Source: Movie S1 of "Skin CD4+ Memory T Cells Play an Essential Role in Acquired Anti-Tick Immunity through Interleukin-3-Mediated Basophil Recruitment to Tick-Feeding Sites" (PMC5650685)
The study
The authors infest mice with larval Haemaphysalis longicornis ticks once or twice, 14 days apart and on opposite flanks, and ask which cells and cell products control the presence of basophils, a rare type of white blood cell, in the bitten skin.

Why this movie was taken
It is the live-imaging companion to Figure 1B. The mouse is Mcpt8GFP, in which only basophils express GFP (green). It was infested twice, and the flank skin was imaged under isoflurane anaesthesia on day 2 of the second infestation. The paper says the field is a tick-feeding site with a tick mouthpart, but no label or outline marks the mouthpart in the frames seen. Single panel, one green channel. Images were taken every 2 min for 1.5 h; the file has 225 frames, so each time point probably spans about five frames. No clock in the frames seen. Scale bar 100 µm.

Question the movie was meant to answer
Where are the green cells in the skin at a tick-feeding site, and what do they do over time?

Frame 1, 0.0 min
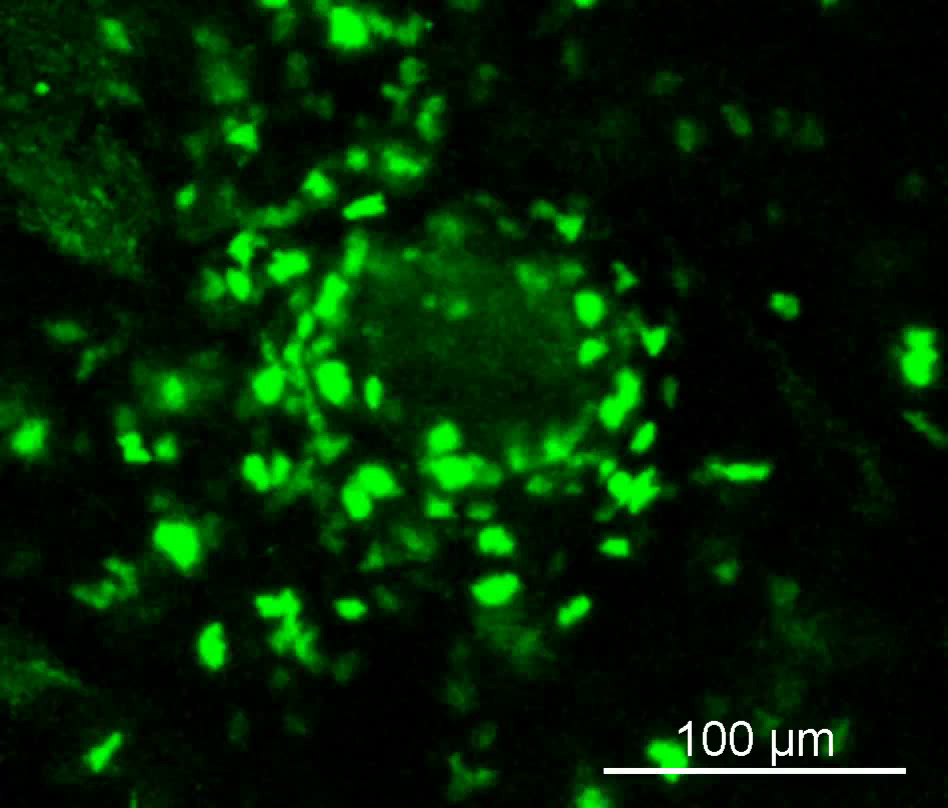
Basophils are already gathered at the bite, many of them in a broken ring around a dim oval core about 80 µm across. The core is probably where the tick's mouthpart enters the skin; its faint, even glow could be autofluorescence or out-of-focus signal, and an unlabelled hair follicle could look similar. Only basophils express GFP from Mcpt8, so each compact bright body, roughly 10 µm across, is one cell or a small cluster, while dimmer ones probably lie deeper or shallower. The large patch at the field edge beyond the crowded side has a fine fibrous texture and is probably autofluorescent skin or hair; the smooth hazy patches elsewhere, including one on the sparse flank, could be out-of-focus basophils.

Basophils normally make up under 1% of blood leukocytes. From other work, a first infestation leaves memory CD4 T cells in the skin and raises tick-specific IgE; on re-infestation those T cells make IL-3, which promotes basophil entry, and antigen crosslinking IgE on FcεRI releases histamine that helps the host resist feeding [PMC6293010]. At such sites the cells cluster around the mouthpart within the thickened epidermis [PMC6043789]; this movie does not show depth.

Here the cells crowd the core's edge, few lie inside it, and one flank beyond the ring is sparse. Some are rounded, others elongated or strung in a line, perhaps squeezed along tissue fibres or a vessel. A still cannot separate crawling from anchored cells; the movie will test whether they arrive, patrol or stay.

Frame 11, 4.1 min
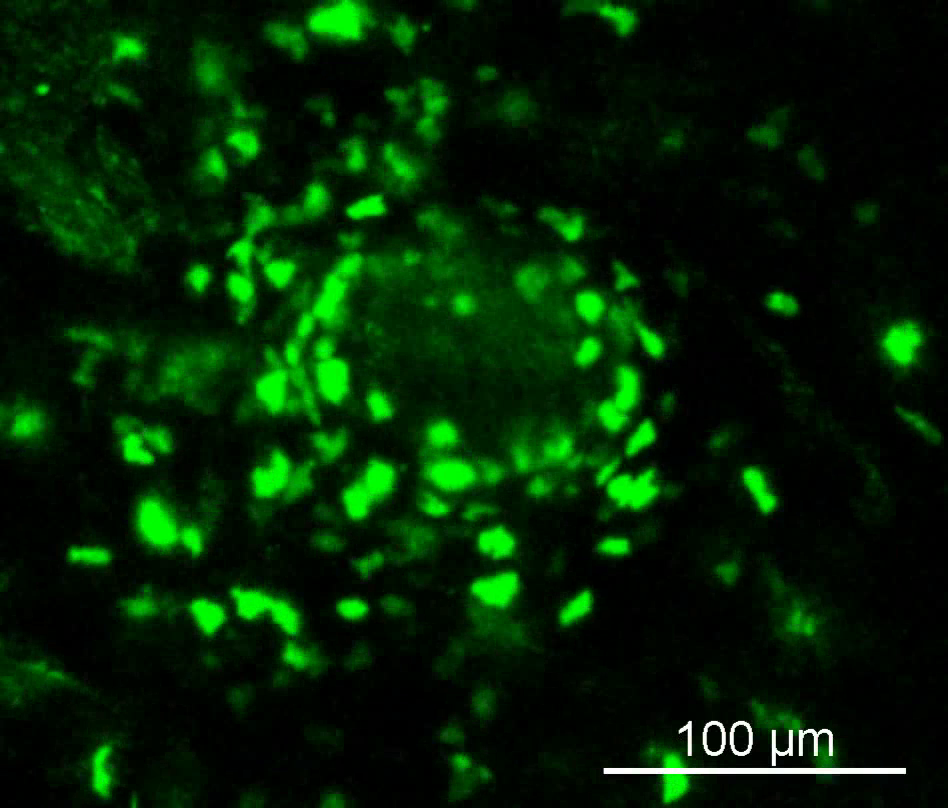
The basophils show two behaviours: those at the core's edge stay put, while in the surrounding skin a minority crawl among neighbours that are also nearly still. Along the ring, most cells keep their positions and neighbours, shifting by less than a cell width, so they are probably held by adhesion, dense matrix or a local stop signal. Beyond it, roughly three in five bodies also shift less than 3 µm and about one in five moves 6 µm or more. A few minutes is too short to call any of them anchored.

On the sparse flank, a stretched basophil bends, turns and shortens as it moves roughly 8 µm. On the opposite, crowded side, one cell separates from a dim group and travels about 10 µm, away from the core, and a small cell emerges from beside a large bright cluster. The cells change position in three 2-min steps here, so these shifts imply about 1.3–2 µm/min, a plausible pace for leukocytes crawling through tissue by actin-driven shape change. Nearby cells stay still, so tissue drift cannot explain them. The paths share no direction toward the core, which suggests local searching more than recruitment. Dim cells that fade have probably changed depth.

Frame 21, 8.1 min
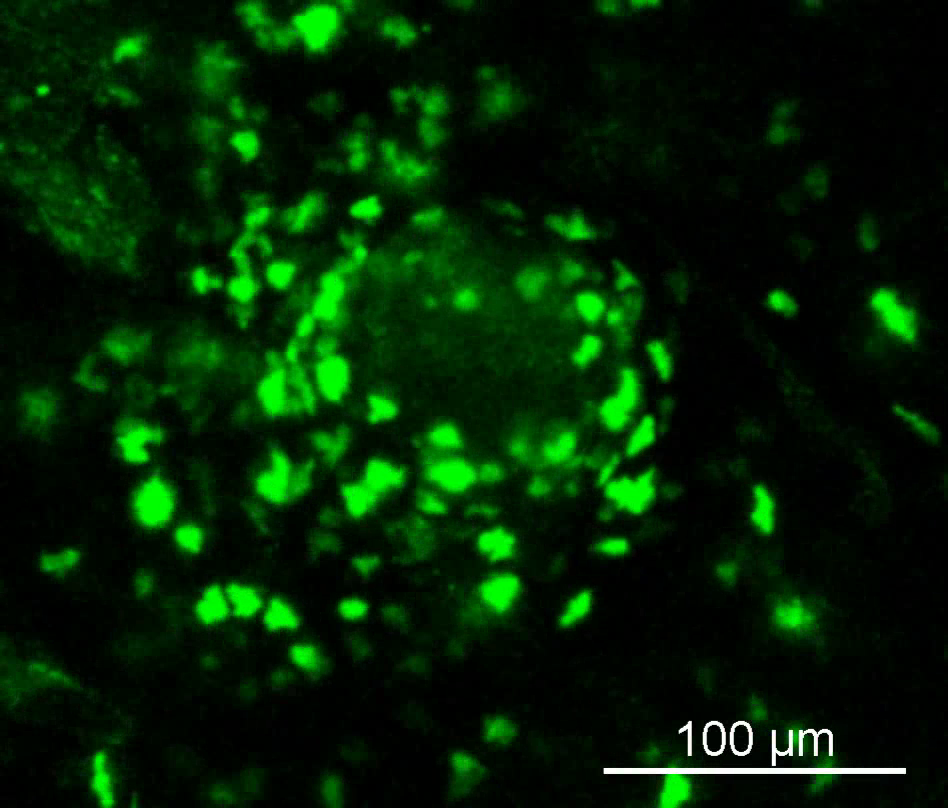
The basophils in the surrounding skin keep crawling, while those at the core's edge mostly hold their places, now over eight minutes. Sustained retention therefore becomes more likely, though the ring is not completely static: on its side nearest the sparse flank, one elongated basophil slides about 6 µm along the rim, so some edge cells may creep along the boundary.

On the crowded side, a rod-shaped basophil moves roughly 10 µm farther from the core across two successive time points, shortening and then bending. That fits crawling by repeated protrusion and rear contraction. Nearby, a large bright body rounds up and shifts about 7 µm, leaving its small neighbour behind, and two touching cells separate; these contacts were transient. On the sparse flank, a rounded basophil elongates as it moves about 10 µm.

The speed remains about 2–3 µm/min, and headings differ. Local searching still fits better than collective attraction to the core, and no clear wave of new cells arrives.

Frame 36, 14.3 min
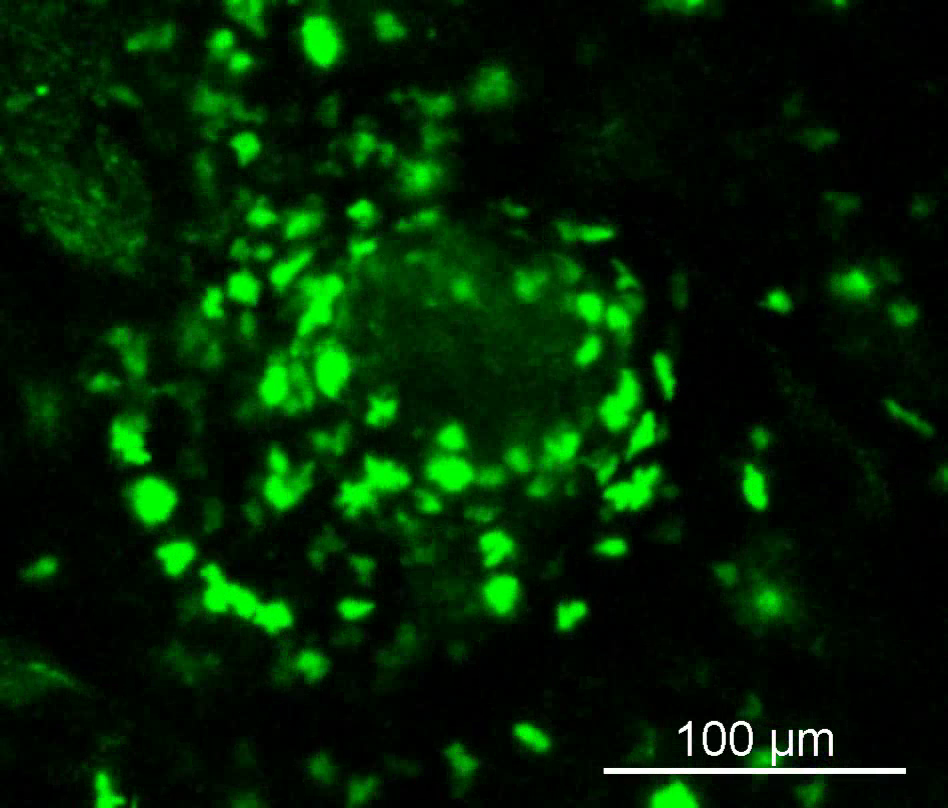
The basophils keep their two behaviours: edge cells remain in place over 14 minutes while cells farther out crawl and rearrange contacts. Along the rim, cells flex and flatten more than they travel. On the crowded side, the thin strand broadens and shortens, so at least some retained cells still remodel their shape, arguing against a simply inert ring.

Farther out on that side, three separate basophils draw into a touching chain by about 12 minutes, and the end cell extends a protrusion toward a neighbour that has moved about 8 µm closer. With two cells beyond, they form a loose outer arc, perhaps following a vessel, matrix fibres or local chemoattractant; overlap in depth could mimic contact.

On the sparse flank, a large bright body resolves into two cells, one travelling 13–16 µm toward the core and dimming, probably as it changes depth. A hazy cell there also moves inward by about 9 µm, but others move sideways or outward. Some attraction is possible, yet local searching still fits better.

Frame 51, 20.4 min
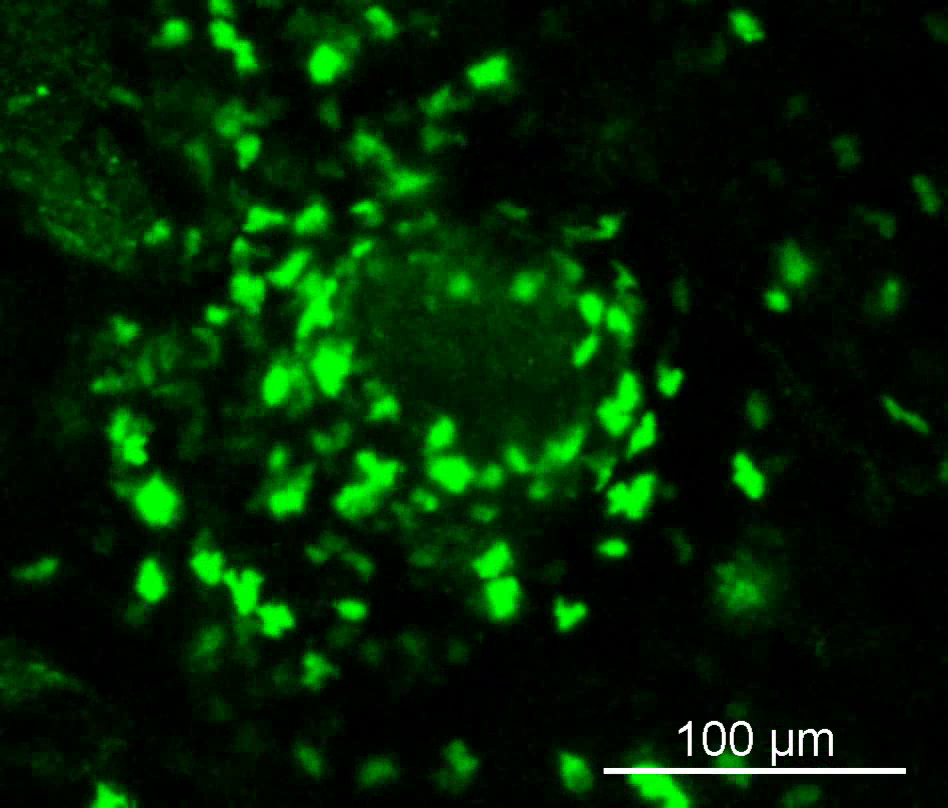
The basophils beyond the core keep crawling in conflicting directions, while the rim stays largely in place over 20 minutes. The outer chain comes apart: by about 18 minutes the cell that had extended a protrusion moves into it, travels about 8 µm and pulls off its neighbours. The cell it was reaching toward flattens, then elongates and moves about 11 µm farther from the core. The contact was therefore brief, or only overlap in depth, and gives no sign of a stable cluster.

On the sparse flank, a hazy basophil travels about 20 µm toward the core, passing a small cell that barely moves, and a larger hazy patch lower on that flank also shifts about 8 µm inward. Below the core, near the scale bar, another cell crawls about 18 µm outward. At up to 3 µm/min in opposite directions, these paths still favour local searching over a shared attractant, although two inward movers on one flank leave some attraction possible.

Most rim cells only flex, so retention there is probably local, through adhesion, matrix or a stop signal. Two dim cells within the core's outline also stay put, possibly above or below it.

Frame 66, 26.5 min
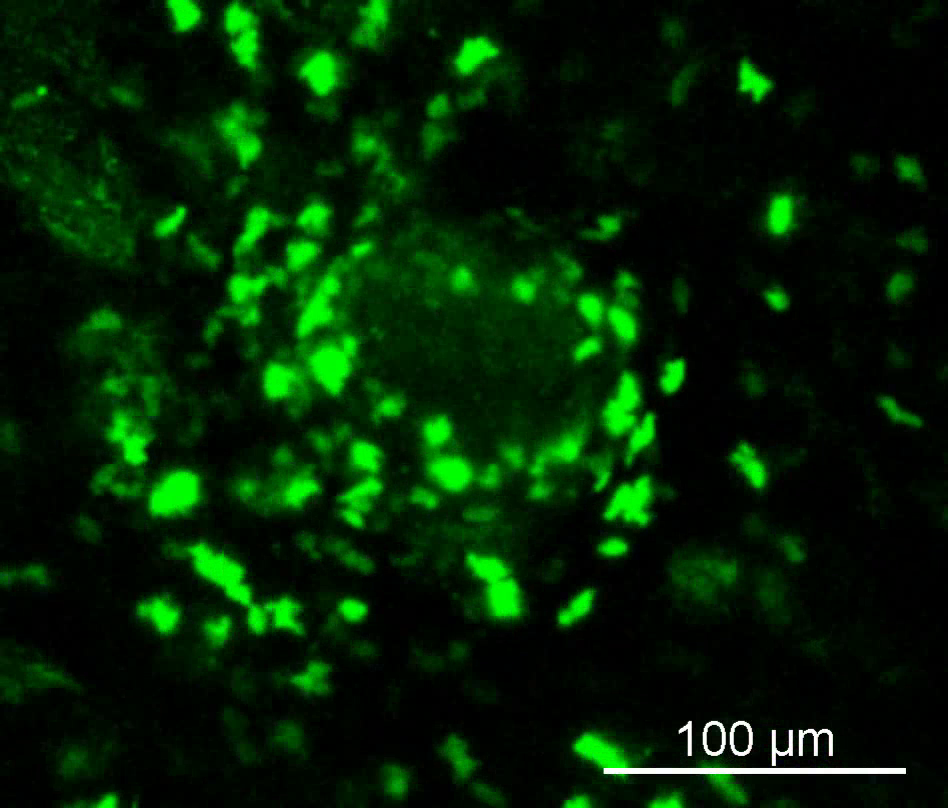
The basophils beyond the core keep rearranging while the rim holds, now for 26 minutes, which strengthens local retention. In the outer chain, two cells straighten end to end into a continuous strand and separate from the third; a small basophil then brightens in the gap, probably rising into focus, and by the end touches the strand. The chain is thus partly rebuilt by another cell, perhaps because the cells share a fibre or vessel as a track. Beside them, a large bright body elongates and advances about 6 µm toward the core, while a neighbour crawls about 11 µm, mostly sideways around the core.

On the sparse flank, the basophil that had been heading inward turns and moves about 17 µm around the core, fastest in the first two minutes, and brightens as it probably enters the focal plane. A turn like this fits searching better than steady attraction. Near the scale bar, another cell probably travels about 20 µm inward.

The large hazy patch on the sparse flank shifts about 14 µm farther toward the core while dimming, and a fainter part stays behind, so it is probably two or more out-of-focus basophils, at least one on a steady inward course.

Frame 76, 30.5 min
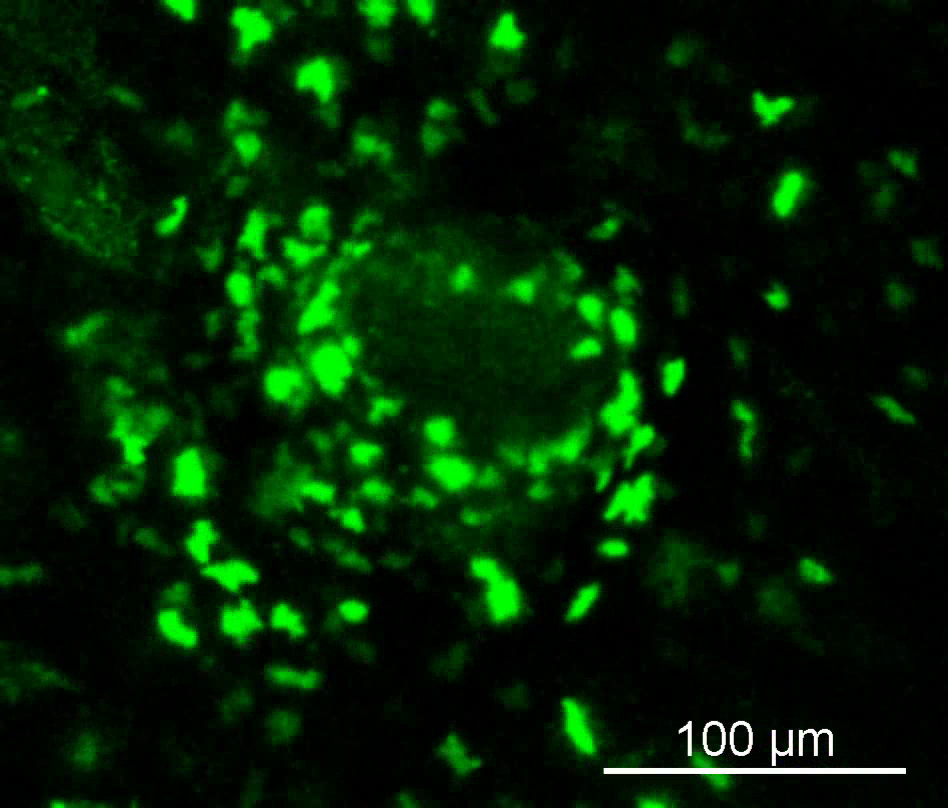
The basophils beyond the core keep changing partners and headings, while the rim holds through 30 minutes apart from slight flexing, which again points to a local cause of retention. In the outer chain, the continuous strand first kinks into two lobes, then resolves into two barely touching cells. Meanwhile the small cell at its far end draws back and merges in outline with a neighbour, perhaps through contact or overlap in depth. Linkages therefore last only minutes, which fits passing encounters along a shared path better than a stable cluster.

Headings remain mixed at about 2–3 µm/min among the clearest movers. Near the scale bar, an elongated basophil swings round to point at the core and advances about 11–13 µm. On the sparse flank, one cell stretches and moves about 12 µm parallel to the rim, while another brightens and travels about 10 µm outward, probably entering focus. The out-of-focus body there fades but shifts about 9 µm farther inward, keeping the heading it has held so far. Local searching still fits most of the cells; these two inward movers could be following a local cue or a guiding fibre, and do not show a shared pull.

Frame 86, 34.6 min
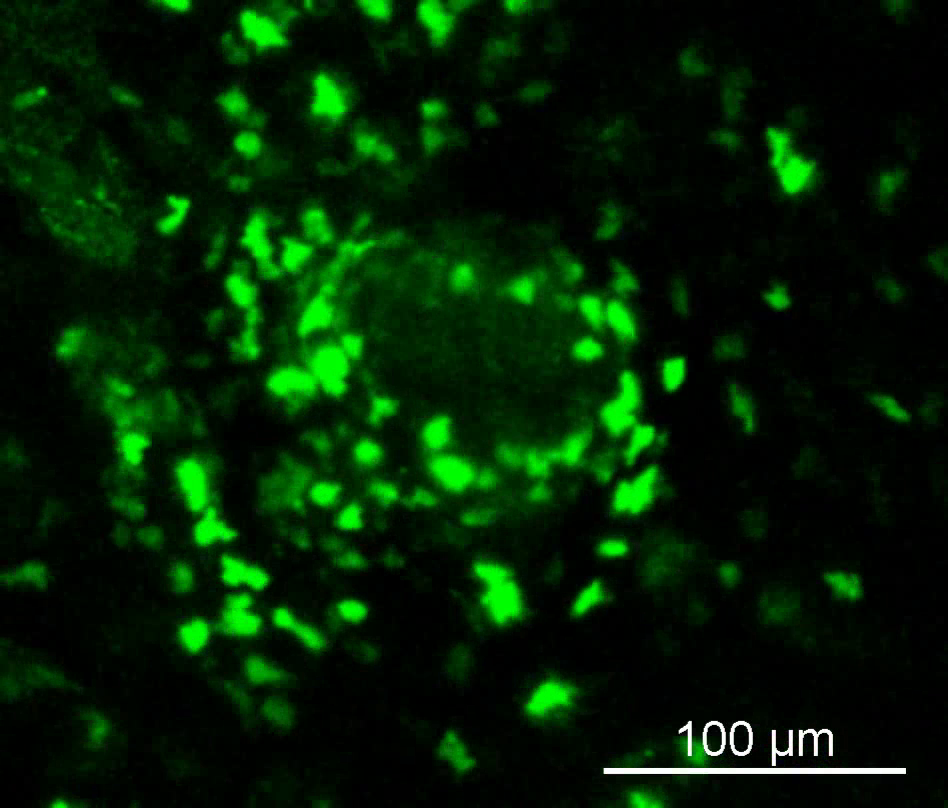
The basophils in the surrounding skin keep crawling, and two show a persistent inward heading. The cell near the scale bar that had turned toward the core bends into a hook, then rounds up about 11 µm nearer, adding to its earlier advance. The out-of-focus body on the sparse flank, still blurred, is now about 50 µm nearer the core than at the start, an average near 1.5 µm/min. Such persistence could reflect a local attractant or a guiding fibre, but another basophil elongates, then shortens about 10 µm farther from the core, so a shared inward pull remains unproven.

On the sparse flank, two separate basophils converge, one moving about 12 µm and the other about 6 µm, until they touch; this may be a chance encounter or short-range attraction. The outer chain reshuffles again, one cell stretching into a thin rod. Between chain and scale bar, a large body extends a narrow protrusion toward the core, then retracts it while staying put, so probing need not lead to travel.

Rim cells mostly hold through 34 minutes. One flattens against its neighbour, again showing retained cells changing shape in place.

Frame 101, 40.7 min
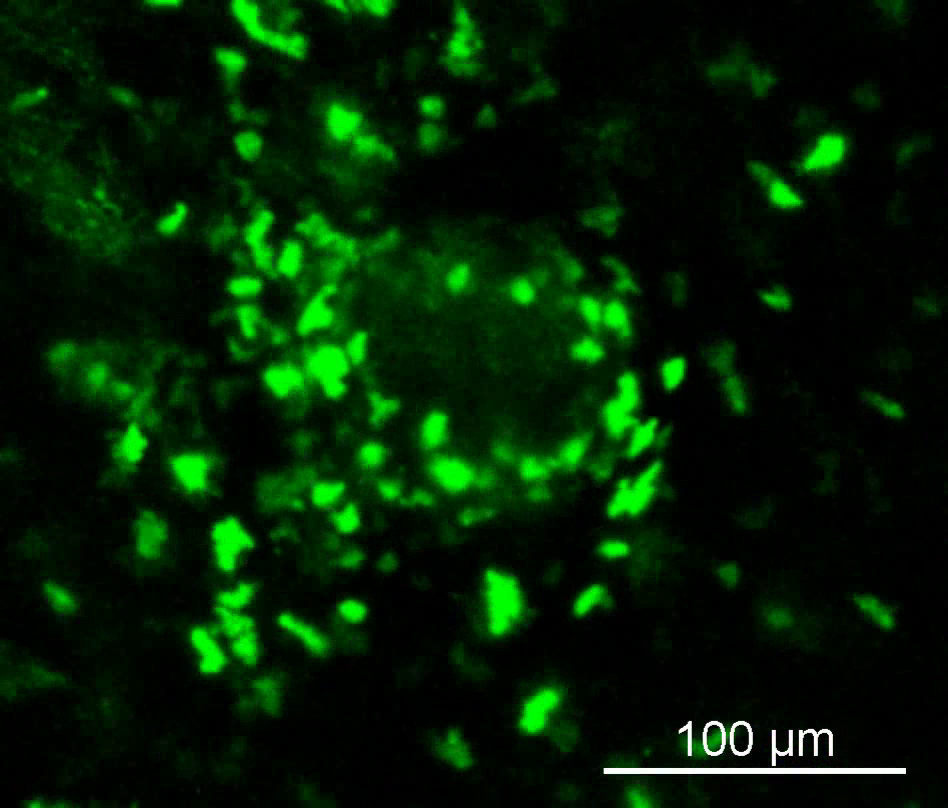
The basophils around the core keep making and breaking contacts while the rim holds for about 40 minutes, so local retention remains the best explanation there. On the sparse flank, a touching pair, probably the two that converged earlier, broadens, elongates and then separates to about 18 µm between centres. Their contact lasted only minutes, favouring a passing encounter over stable attraction.

In the outer chain, two neighbours meet in a zigzag by about 37 minutes, then merge into one compact outline through close contact or overlap in depth. The cell above rounds up, and the group below splits into separate lobes. These basophils may be moving along a shared track.

Headings still conflict: one cell above the scale bar crawls about 14 µm outward, while another beyond the crowded rim moves about 9 µm inward. The basophil that probably advanced toward the core earlier now elongates and backs away about 5 µm, weakening the case for sustained attraction. At the crowded rim, a thin strand breaks up, showing that retained cells continue to remodel.

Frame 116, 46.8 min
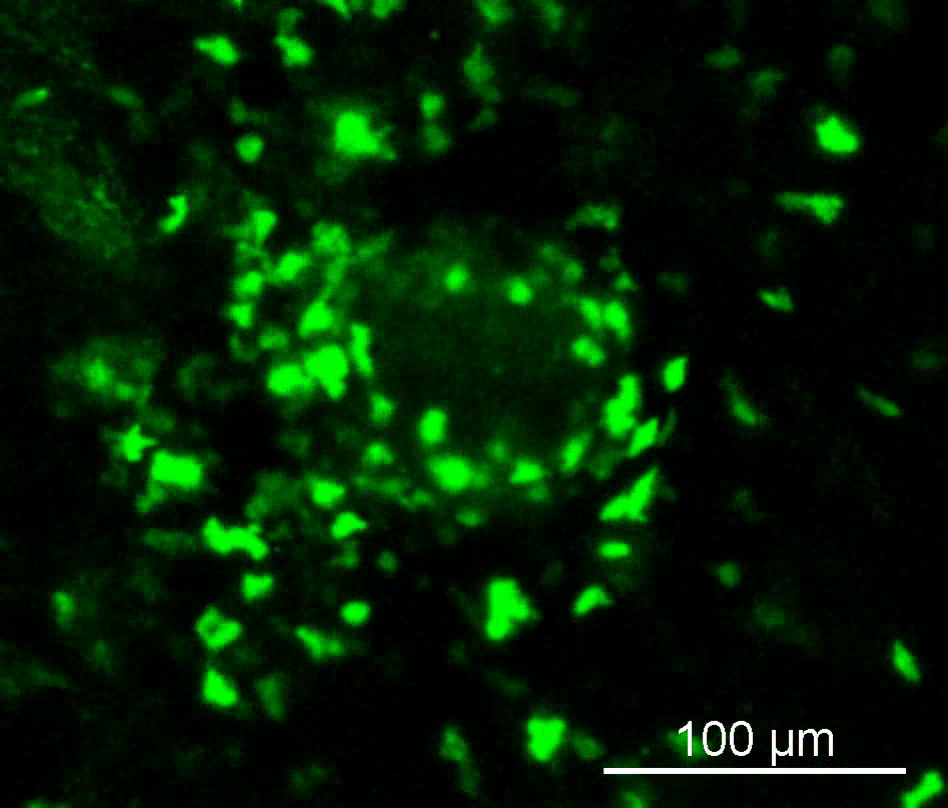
The outer chain of basophils disperses while the rim holds through nearly 47 minutes, so the chain again behaves as a temporary gathering and the ring as locally retained cells. From about 43 minutes the chain's members separate: the end cell crawls about 13 µm away from the core, the cell nearest the rim shifts about 8 µm the opposite way, and the one between them stays and curls into a hollow outline, perhaps one bent cell or two touching. The neighbouring large body stretches sideways into two lobes, probably two overlapping cells.

On the sparse flank, the recently separated pair keeps moving outward, by roughly 8 and 12 µm, and widens its gap to about 26 µm. Another basophil there crawls about 19 µm outward at 3 µm/min, while a bright one enters the field from its outer edge. Several outward paths at once weigh against a strong, field-wide pull toward the core. At the rim, cells change shape more than position.

